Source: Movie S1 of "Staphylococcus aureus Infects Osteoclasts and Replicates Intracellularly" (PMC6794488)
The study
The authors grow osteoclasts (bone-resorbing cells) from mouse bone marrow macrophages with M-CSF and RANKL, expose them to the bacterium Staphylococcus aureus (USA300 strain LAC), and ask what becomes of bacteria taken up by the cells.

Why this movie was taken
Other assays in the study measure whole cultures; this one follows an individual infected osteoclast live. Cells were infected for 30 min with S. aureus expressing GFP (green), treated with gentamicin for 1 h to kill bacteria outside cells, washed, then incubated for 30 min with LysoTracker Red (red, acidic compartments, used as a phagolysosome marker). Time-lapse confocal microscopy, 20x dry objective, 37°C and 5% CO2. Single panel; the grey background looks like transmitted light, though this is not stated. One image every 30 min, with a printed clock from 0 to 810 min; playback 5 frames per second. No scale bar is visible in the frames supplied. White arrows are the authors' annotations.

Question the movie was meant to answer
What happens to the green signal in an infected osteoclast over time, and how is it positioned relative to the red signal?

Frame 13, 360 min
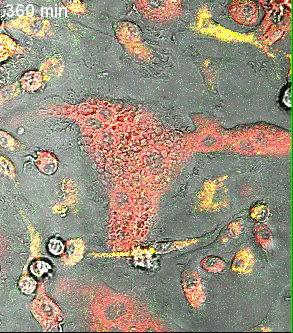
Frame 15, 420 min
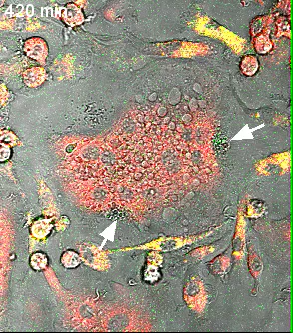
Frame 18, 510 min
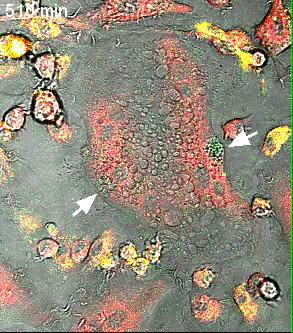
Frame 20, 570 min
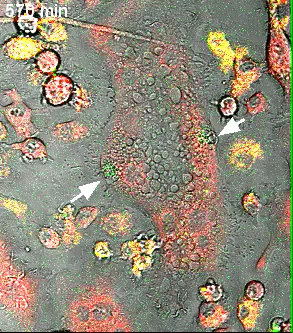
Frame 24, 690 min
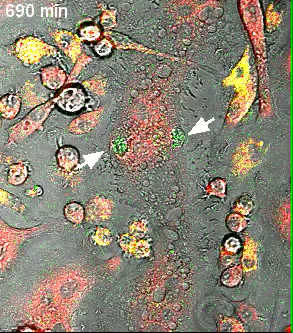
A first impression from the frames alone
Rapid, regional and reversible vacuolation that precedes any visible bacterial cluster. Frames: the cytoplasm is smooth at 300 min, bubbly in the upper arm at 330 min, granular through body and lower arm at 360 min while the side arm stays smoother, and filled with pale, LysoTracker-poor vacuoles from 390-420 min. Vacuoles largely recede from the central body by 780-810 min while the cell keeps moving. The background does not mention this. Inference: a diffusible S. aureus toxin, macropinocytosis, endolysosomal swelling (for example a PIKfyve-like defect) or culture/light stress. Recovery without death, with GFP bacteria still present, makes simple terminal toxicity unlikely. It may also create non-acidic space in which bacteria can survive.

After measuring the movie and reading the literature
One infected bone-eating cell foams before bacteria glow
In one filmed bone-resorbing cell carrying Staphylococcus bacteria, clear bubbles spread from one end within about an hour, about half of the acid-dye signal was then lost, and the cell later contracted and drew into pieces; whether the bacteria caused this, and whether the bubbles truly cleared, is untested.

What is missing comes first: no uninfected or killed-bacteria movie, no fluid tracer and no second movie exist here. Cause and vacuole origin are therefore untested, and everything below is one cell.

That cell does turn to foam, quickly and from one end. Through 300 min its cytoplasm is smooth. At 330 min the upper arm alone leaves its earlier range (texture 16.8; maximum 12.9 in 316 boxes); body and lower arm follow by 360 min while the side arm stays within it. Background and one neighbouring osteoclast do not change at that step, which argues against focus, light and a diffusible factor.

A second event was missed by the first reader. Integrated acid-dye signal is flat to 360 min and then falls by about half by 630 min. The neighbour's signal dipped at 390-420 but came back, so bleaching is unlikely; it is a small, clipped control, and the composite is saturated. I could not confirm by measurement that the vacuoles themselves are dye-poor: disc contrast was the same before the foam.

Two parts of the claim weaken. 'Before any visible cluster' holds for green light, which persists from 420 min. But dark granules at 360-390 appear continuous with the clump the authors arrow at 420, which is not yet green. Bacteria may already be there. 'Reversible' is not shown: the end-stage body is more textured and much smaller, and the lower piece keeps vacuoles at 690-750 min. Contraction and separation explain this at least as well; osteoclast fission is known in culture.

The likeliest vacuoles are swollen macropinosomes or late endosomes, by resemblance to drug- or Ras-driven tumour cells. Infection as trigger is about even with spontaneous vacuolation. The paper's own figure counts against a general rule: of 3 infected osteoclasts, only this one foams at the printed times, and the other 2 still grow clusters.

Fig 4A prints this cell with foam at 480 and 570 min but skips the onset, and the passages read discuss only vacuoles that hold bacteria. Ten searches found no report of it.

What is left is an order of events worth testing, in one cell: foam, acid-dye loss, then visible bacterial growth. Matched uninfected and killed-bacteria movies over many cells, with a fluid tracer and a fresh acidity probe, would decide it.

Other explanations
Triggers (sum with the 45% above):
(1) Spontaneous vacuolation of a large mature cultured osteoclast: 40%. For: no uninfected movie; 2 of 3 infected cells do not foam; dark unlabelled holes in the 2 h Fig 5A osteoclast. Against: 5 h smooth, then abrupt onset close in time to the clusters.
(2) Diffusible toxin in the medium: 5%. Against: neighbour does not foam in the same frames; medium counts near zero, for day-0 and day-2 cultures.
(3) Light or heat: 6%. Against: neighbour under the same illumination; but n = 1 and cell size and dye load differ.
(4) Focus or thickness change: 4%. Against: background and neighbour at 330-360. It may contribute to the high late texture.
Within the 45%: a bacterial toxin acting from inside the cell, host response to uptake, and ion/pH imbalance of endosomes cannot be told apart.
End phase: contraction and separation (60%) over true clearing of vacuoles (40%). Fission is known in cultured mouse osteoclasts; complete separation was not verified here, a stalk still joins upper and central parts at 810 min.

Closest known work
Nearest opened: PMC4329815 (passages), review of hyperstimulated macropinocytosis: vesicle waves at 13-80 min, phase-lucent LysoTracker-negative vacuoles. Same look and speed; differs in being Ras- or drug-driven tumour cells.
PMC10803372 (passages): rapid, reversible endolysosomal swelling under a drug inhibiting PIKfyve; weakly stained large vacuoles; differs in cell type and in total LysoTracker, which rises there.
PMC6794488 (source, opened): same cell; vacuoles holding bacteria only.
PMC3349023 (passages): fission of live mouse osteoclasts, uninfected.
PMC12353046 (searched inside): S. aureus-infected mouse osteoclasts; no match for 'vacuol' or 'morpholog'.
Abstract only: PMC7938889 osteomorphs; PMC6169148 LysoTracker-negative macropinosomes; PMC2374909 and PMC4926156 H. pylori VacA vacuolation; PMC5632962 and PMC8013776 S. aureus alpha-toxin and LC3/Rab7 compartments.
Left as new: only the order in one infected osteoclast, foam then dye loss then visible bacterial growth. Ten title/abstract searches found no report of it; that is weak evidence of absence.

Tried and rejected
Automatic disc counting: found nearly as many discs in smooth cytoplasm, size pinned at 5.6 px; not used for number or size, and its red contrast did not change at onset. Focus/contrast shift: rejected for 330-360 by background and neighbour. Simple photobleaching: unlikely, since the neighbour's red dipped and recovered. Green in the granules before 420: lower arm at 360 G-B 27.5 against cell 19.9±9.7, within noise. Neighbour as lasting negative control: texture 14-17 in several frames from 630 min; zoom shows overlying curly debris and, at 810, a few dark-rimmed vesicles, not foam; usable at the onset only. Dark granules left outside the retracting cell at 390-450: no green, identity unknown. Micrometre sizes not given: the movie has no bar.

